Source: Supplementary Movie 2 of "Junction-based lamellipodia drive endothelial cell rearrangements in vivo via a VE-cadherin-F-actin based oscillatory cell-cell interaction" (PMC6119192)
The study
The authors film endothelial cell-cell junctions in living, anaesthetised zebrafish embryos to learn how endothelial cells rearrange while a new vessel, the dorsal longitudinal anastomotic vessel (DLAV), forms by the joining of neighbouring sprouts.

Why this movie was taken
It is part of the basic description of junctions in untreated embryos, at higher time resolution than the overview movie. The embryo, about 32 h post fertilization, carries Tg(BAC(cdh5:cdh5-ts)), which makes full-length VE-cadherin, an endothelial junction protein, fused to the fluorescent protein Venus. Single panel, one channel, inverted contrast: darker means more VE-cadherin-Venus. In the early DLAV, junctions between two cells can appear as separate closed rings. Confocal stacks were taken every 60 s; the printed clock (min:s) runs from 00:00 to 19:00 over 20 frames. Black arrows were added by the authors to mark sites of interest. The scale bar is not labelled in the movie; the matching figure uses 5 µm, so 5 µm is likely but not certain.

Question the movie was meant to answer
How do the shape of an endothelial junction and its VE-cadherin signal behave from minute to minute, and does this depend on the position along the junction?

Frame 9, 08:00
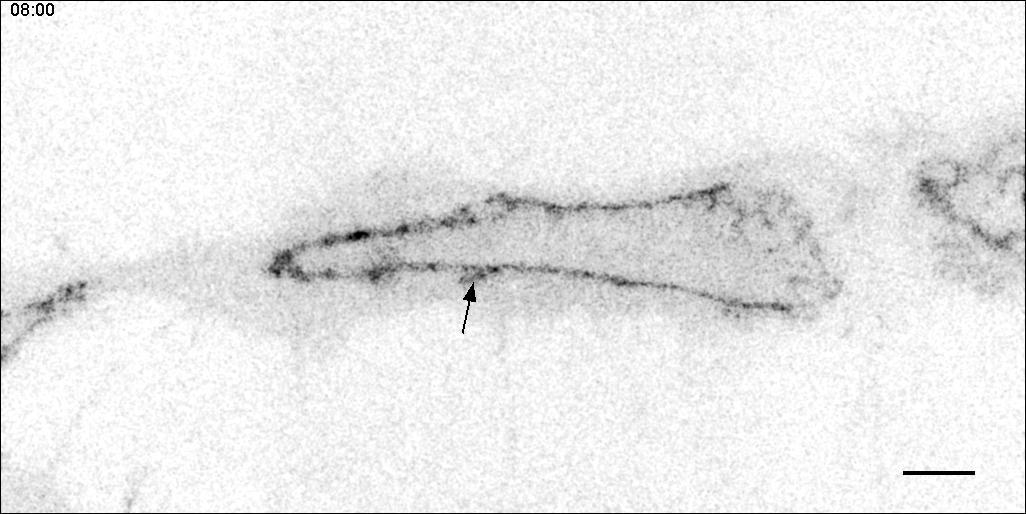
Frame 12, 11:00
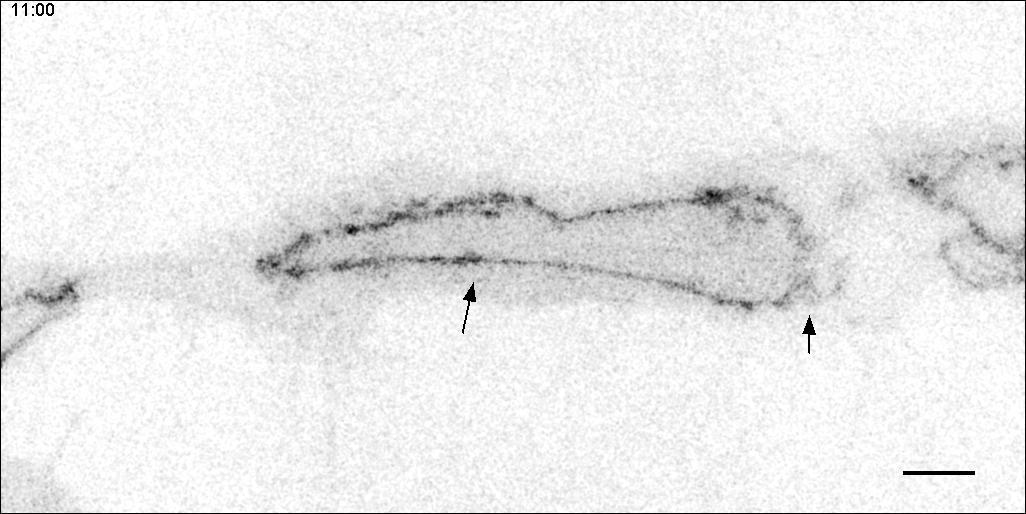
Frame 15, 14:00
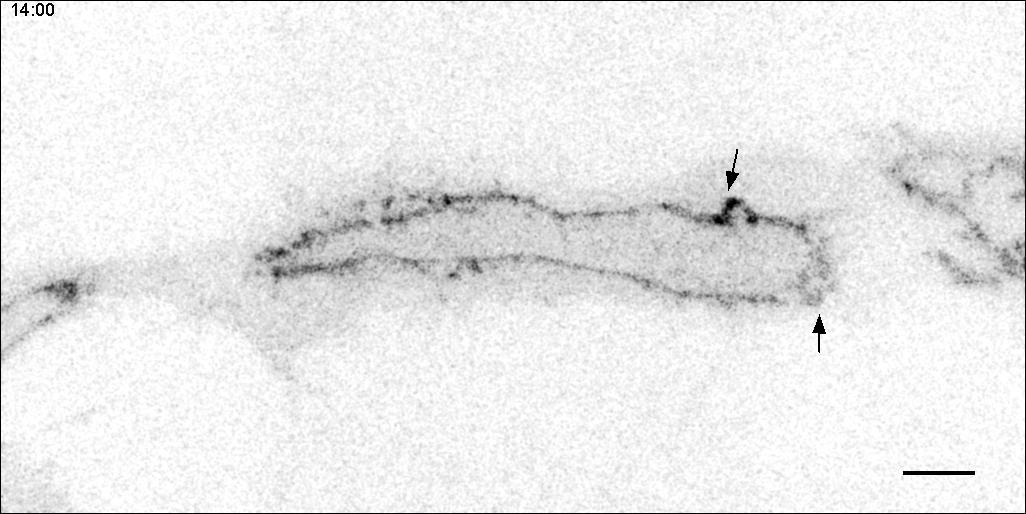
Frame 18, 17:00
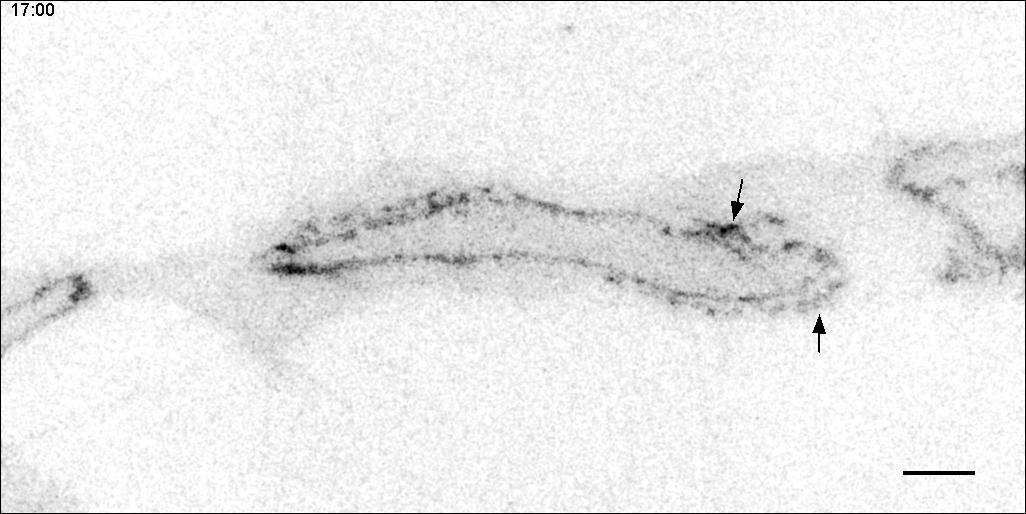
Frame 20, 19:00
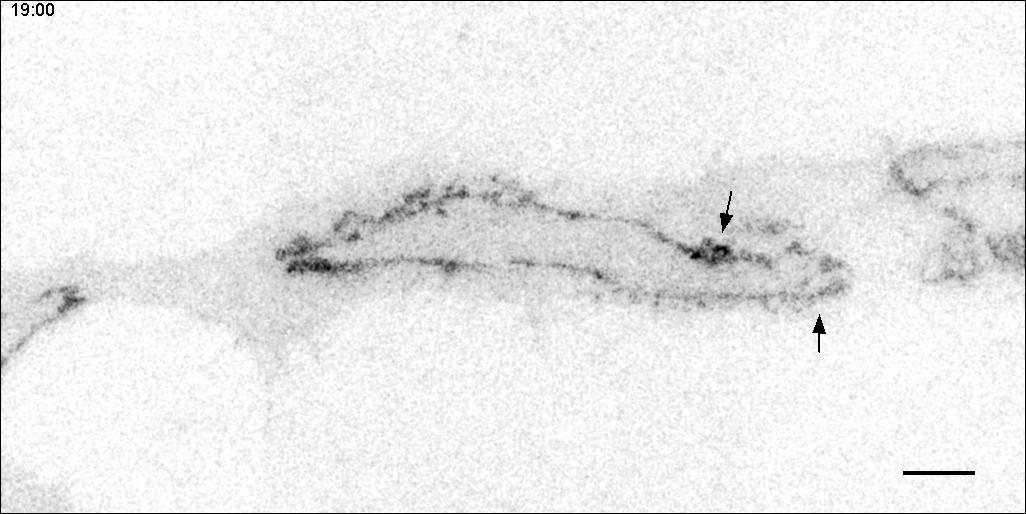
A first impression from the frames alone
The side junction retreats by switching to an inner VE-cadherin strand and leaving outer remnants. Frames: at 10:00-13:00 a fainter strand lies inside the main line. At 14:00 both flanks of the fold lie along the inner course while only a dense peak stays near the old outer one. By 17:00-19:00 the dense material has moved inward and faint puncta remain outside. At the pole, the apparent order is the opposite: an outer arc at 11:00, then loss of the inner line by 14:00. Inference: the cells may use the same two-strand handover in both directions, outward to extend a contact and inward to withdraw it. Known work on junction-based lamellipodia stresses the outward case, so an inward handover on a side would be a useful addition. The inner strand could instead be a membrane fold or an endosomal row.

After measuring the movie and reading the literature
Vessel junction side slides inward past inner strand
In one living fish, one side of one contact ring between two blood-vessel cells moved inward by about 3 µm in 3 minutes, passing the place of a faint inner line of adhesion protein; this fits a sliding contact line better than a switch to the inner line, but one-minute frames cannot fully separate the two.

Not testable here: whether outer VE-cadherin moves inward or is replaced, what happens within a minute, and depth. All that follows rests on one event on one ring.

Two endothelial cells in the forming vessel share a ring of VE-cadherin. The first reader proposed that one side withdrew by handing over from an outer to an inner strand, leaving fragments outside.

The two strands are real. In 3 of 3 frames at 11:00-13:00 a fainter line lies 16-19 px (about 1.1-1.3 µm) inside the main one over about 30 px, with about half its signal. At 14:00 both flanks of the fold lie at the inner position and one dense spot lags outside. The lower junction and left half-ring are still during this step.

The switch is not supported, though not excluded. In the 4 columns tracked there, the line moved 13.5 px in the minute of the supposed handover, then 13.5 and 14.2 px in the next two, with no resolved strand ahead. Neighbouring stretches glided. The outer course emptied to background, and the line at 14:00 held at least the signal of both strands. This is what sliding would give. Against it, the inner-strand columns stepped further than their neighbours (8-9 px to the left, 5-6 to the right), after a step of only 4.2 px, and landed on the inner strand; the signal was not conserved later (344 at 16:00); and the step almost equals the gap between strands.

The 'remnants' are not pieces of the former outer line. They lie inside it, where the line passed at 14:00-15:00, and that zone dims before it brightens again; their origin is undecided. At the pole, an inner and an outer line coexist in 9 of 9 frames from 11:00 to 19:00 at y280-295, so the inner line is not lost there. Higher up, a line does move outward.

Movie 5 is the only comparable case among 5 movies opened. Its side retreats smoothly in kymographs, but the tracker's cap and double peaks leave steps possible.

The source paper shows the fold in Fig. 2b without comment in the passages read, marks backward motion in Fig. 3c, and describes an old junction being pulled along to merge with a new one. Later work in this vessel reports contractions that retract excess junction (PMC11564304). The event is best read as inward sliding of a side junction, perhaps by contraction (untested), past VE-cadherin inside the ring. What is left as new is small: one inner strand met once during retreat.

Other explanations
1) Inward handover: the inner strand becomes the junction while the outer is dismantled; about 18%. For: landing within 2 px of the inner strand and a larger step there than in adjacent columns. Against: equally large steps in the same columns afterwards with no resolved strand ahead; gliding at x690 and x798; no remnant on the old course.
2) A lateral JBL that collapses back, outer arc = distal junction, inner = proximal; about 12%. For: the authors' arrow marks this fold and the legend says arrows mark some of the JBL; the kymograph at x760-775 moves outward until about 11:00. Against: the retreat passes the inner strand by about 40 px by 19:00.
3) Fold out of plane, ring rotation or endosomal row as the full account; about 5%. A single-channel projection cannot test depth. Against: the lower junction is still.
4) Drift or display for the step itself: excluded.

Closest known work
Nearest: PMC11564304 (opened, passages), Yin 2024, same vessel: oscillatory contraction straightens junctions, narrows interfaces and retracts junctional loops. Same: inward retreat of excess junction. Left as new: a pre-existing faint inner VE-cadherin strand at the place the retreating side passes, seen once.
PMC6119192 (opened): double junctions, pulling and merging of strands, backward motion; merging described outward at JBL.
PMC11550478 (opened, passages): VE-cadherin patches clear outward into rings; photoconverted clusters move to the boundary, so inner VE-cadherin joining the line is known.
PMC5738342 and PMC7815704 (opened, passages): small lamellipodia (JAIL) at lateral junctions; VE-cadherin plaques cluster and join the junction on retraction, in cultured cells.
PMC8380458 (opened, passages): nothing matching in the passages returned.

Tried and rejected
Two-peak fit at 15:00 was not used (second peak on the box edge) and at 16:00 was marginal (dBIC -4). Fixed-window integrated intensity was too noisy and includes arrows in some columns. Cytoplasm levels to find the overlap edge were too variable. Global phase correlation reports shifts up to 6.7 px, driven by arrows or the moving object, so the left half-ring and lower junction were used. Left half-ring registration gives -4.2 and -6.1 px in x at 17:00->19:00, after the step at issue, so late x positions are less certain. Automatic step tracking in Movie 5 was capped and cannot by itself exclude jumps. Movies 8-10 as negative controls: no comparable side.

